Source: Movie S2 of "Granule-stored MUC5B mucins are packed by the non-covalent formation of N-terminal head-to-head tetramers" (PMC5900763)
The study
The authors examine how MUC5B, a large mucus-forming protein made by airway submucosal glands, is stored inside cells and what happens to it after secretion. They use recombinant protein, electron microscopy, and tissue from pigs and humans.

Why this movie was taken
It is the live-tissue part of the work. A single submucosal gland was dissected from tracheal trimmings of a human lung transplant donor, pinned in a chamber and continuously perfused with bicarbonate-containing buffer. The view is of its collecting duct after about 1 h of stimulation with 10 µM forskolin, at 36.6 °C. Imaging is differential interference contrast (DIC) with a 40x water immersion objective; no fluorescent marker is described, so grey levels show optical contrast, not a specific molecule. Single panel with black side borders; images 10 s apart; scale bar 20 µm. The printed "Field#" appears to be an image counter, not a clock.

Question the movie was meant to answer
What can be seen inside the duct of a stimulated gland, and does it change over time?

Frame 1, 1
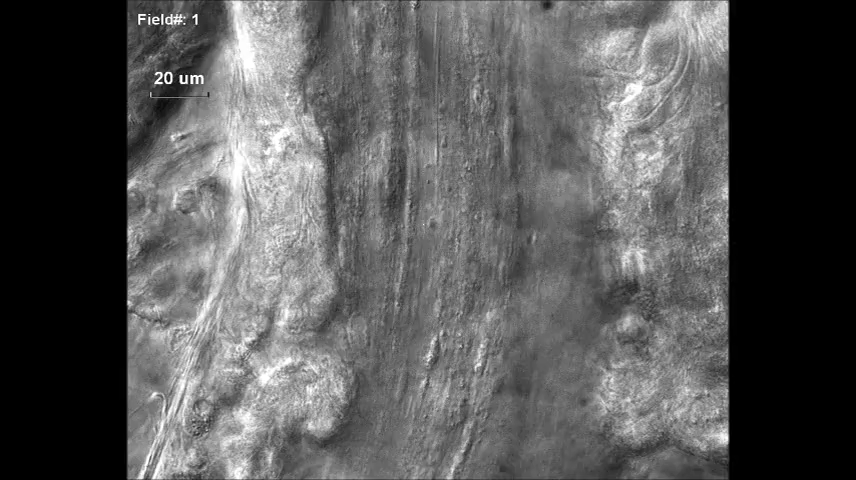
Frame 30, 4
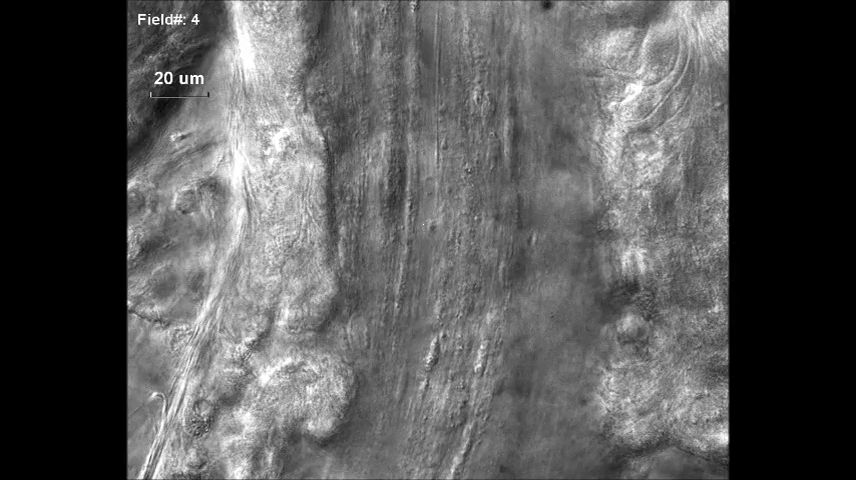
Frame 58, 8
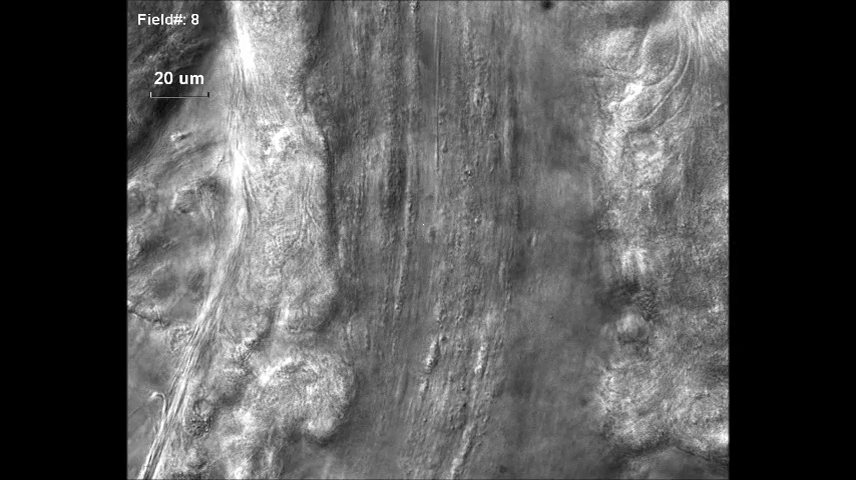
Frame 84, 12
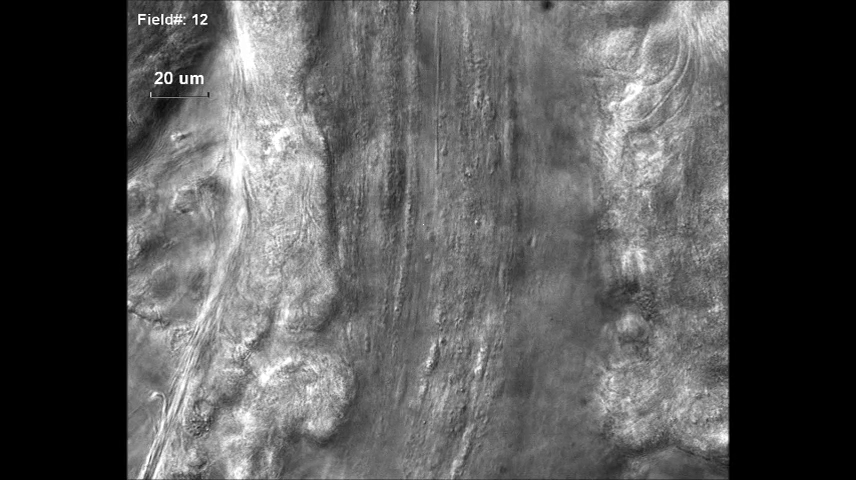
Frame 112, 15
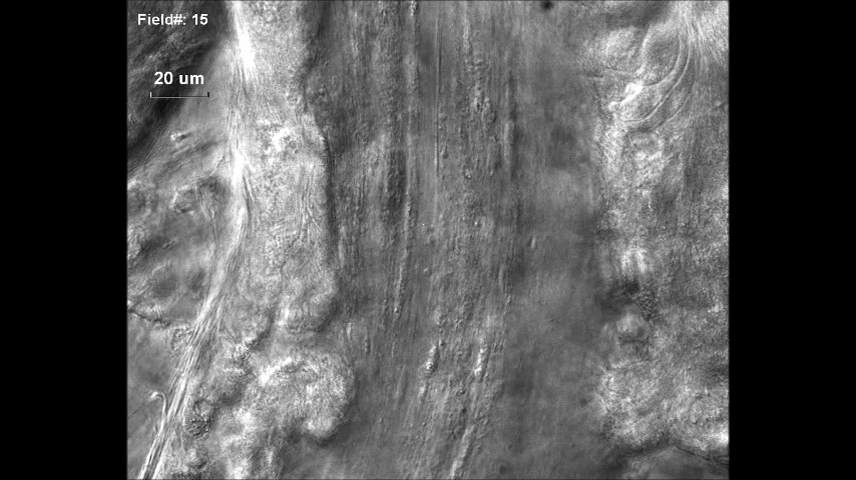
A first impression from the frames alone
Fastest resolved transport is in a narrow off-centre slip lane, not at mid-duct. The frames show the round lane granule keeping about 0.14-0.15 µm/s. The darker granule at the bundle side of the lane moves at roughly 0.03-0.05 µm/s, and the strand and bundle on either side at about 0.01-0.02 µm/s. Most of the speed change falls within a gap about 10 µm wide, roughly a third of the way across a lumen about 90 µm wide. A uniform fluid in a tube would be fastest near the middle and vary smoothly, so the secretion probably has shear-banded or two-phase structure: stiff bundles separated by weaker mucus or serous liquid. Such lanes could let fluid and serous proteins pass mucin that is hardly moving. The cause is inference, and depth differences could mimic part of the profile.

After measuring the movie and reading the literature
Fast granules share one narrow duct lane
In one stimulated human airway gland duct, all four fast granules that could be tracked travel down a single strip about 5 µm wide, a third of the way across the duct, 5 to 20 times faster than the mucus beside them, and three of the four keep their spacing and hardly jiggle, which does not look like free watery liquid.

What cannot be tested comes first: the movie has one focal plane, one gland, no marker and no second live movie. Depth, repeatability and the lane's contents are therefore open.

The movie shows a human tracheal gland duct after about an hour of forskolin. Most of the lumen holds aligned mucus that creeps downward. The reader said the fastest visible transport runs in a narrow lane off the midline. That is seen: 4 of 4 fast objects tracked run in one lane about 5 µm wide, a third of the way across, and its continuation.

With the walls still, the strand left of the lane moves at 0.010-0.018 µm/s and the bundle on the right at 0.020-0.028, slowing further away. In the lane, a round granule moves at 0.142, a smaller one at 0.151 and a cluster at about 0.15-0.17; a blurred object the reader missed moves at about 0.35. The round granule overtakes a 0.04 µm/s granule only 2-3 µm to its side. Granules pasted elsewhere stood out even at half contrast, so the lack of fast, in-focus granules at mid-duct is meaningful.

Several results narrow this. Three of the four objects travel together with nearly constant spacing, so there are about two independent cases. Slow texture at 0.018-0.024 µm/s shares the lane's columns, and the upper duct shows no fast texture. The fastest object is out of focus higher up, so depth matters.

The cause is inferred. The reader suggested stiff bundles separated by weaker mucus or serous liquid. In water the round granule should wander about 2 µm sideways every 10 s. It wanders 0.05 µm, which is the error of the tool, and pasted wandering granules were recovered at their true size. The smaller granule gave 0.18 µm. So the trio is probably not in free liquid: it sits in gel-like mucus or on an unseen thread. The blurred object is too noisy to judge. Shear banding is untested, and a smooth profile in depth is not excluded.

The paper already says that particle flow seemed faster than the strands, and takes it as liquid that could pull mucin out. Its Fig. 5D is a still, Fig. 6E a schematic, and the legend adds nothing. On the tracheal surface, beads outrun bundles about threefold (PMC5596833). What remains new is the map, the numbers, and the doubt that these particles mark free liquid. Tracer beads with z-stacks would decide.

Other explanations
1. Smooth profile in depth, lane granules simply nearer the axis in z: about 25%. For: slow texture shares the columns, the 0.35 µm/s object is blurred higher up, no fast lane in the texture itself. Against: the fast round granule passes a sharp 0.04 µm/s granule at 2-3 µm, and no other column shows fast granules. Injection used an in-focus granule, so out-of-focus fast objects elsewhere may be missed.
2. Granules carried on an unseen fast thread or as one lump: about 30% and overlapping the best explanation. For: near-constant spacing of the trio and no jitter. Against: late change in spacing, and a second object at 0.35 µm/s. In this case 'lane' means one moving strand, not a channel.
3. Free serous liquid in the lane (reader's option): about 7% for the trio. For: the paper's model and smooth look. Against: jitter. Open for the blurred object.
4. Few tracers: the lane may be where granules happen to be, with other fast lanes empty. Not testable here; about two independent cases. 
5. Drift, compression or repeated images: <2%.

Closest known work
Nearest: PMC5900763 (source; opened). Same movie, already says particles seem faster than strands. Left as new: the numbers, the confinement of fast granules to one off-centre lane, the 2-3 µm speed step, and the lack of jitter, which questions reading the particles as free liquid.
PMC5596833 (opened): piglet tracheal surface, 40 nm beads about 1 mm/min against MUC5B bundles about 0.3 mm/min; same kind of decoupling, outside the gland.
PMC9060506 (passages opened): strands emerge from gland ducts; no flow inside the duct in passages read.
PMC10022022 (passages opened): proteins on bundles versus washed off; no duct flow.
PMC8794846, PMC7541087, PMC10661087: openings only. Searches 16, 22-24, 26, 30, 31, 35 gave no velocity map inside an airway gland duct; paywalled isolated-gland work is not covered.

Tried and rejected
A one-image-lag correlation map was integer-limited and hid slow speeds; replaced by a four-image lag with sub-pixel fit. First lane trackers stopped on a bad seed; redone by centroid. Cluster jitter discarded because its shape changes. High values near the right wall had weak correlation (0.24 at the printed point) and weak search scores in the injected-free search (4-4.8 at 2-2.5 px/image); not counted as fast lane objects. My first draft treated the lane objects as independent and called the blurred object's jitter unmeasurable; a check corrected both. The round granule's bright core is only 1.3 µm at half maximum; 2.8 µm is its whole outline by eye, and a smaller size would make the expected water jitter larger. Drift, wall motion and codec freezing do not explain the lane.

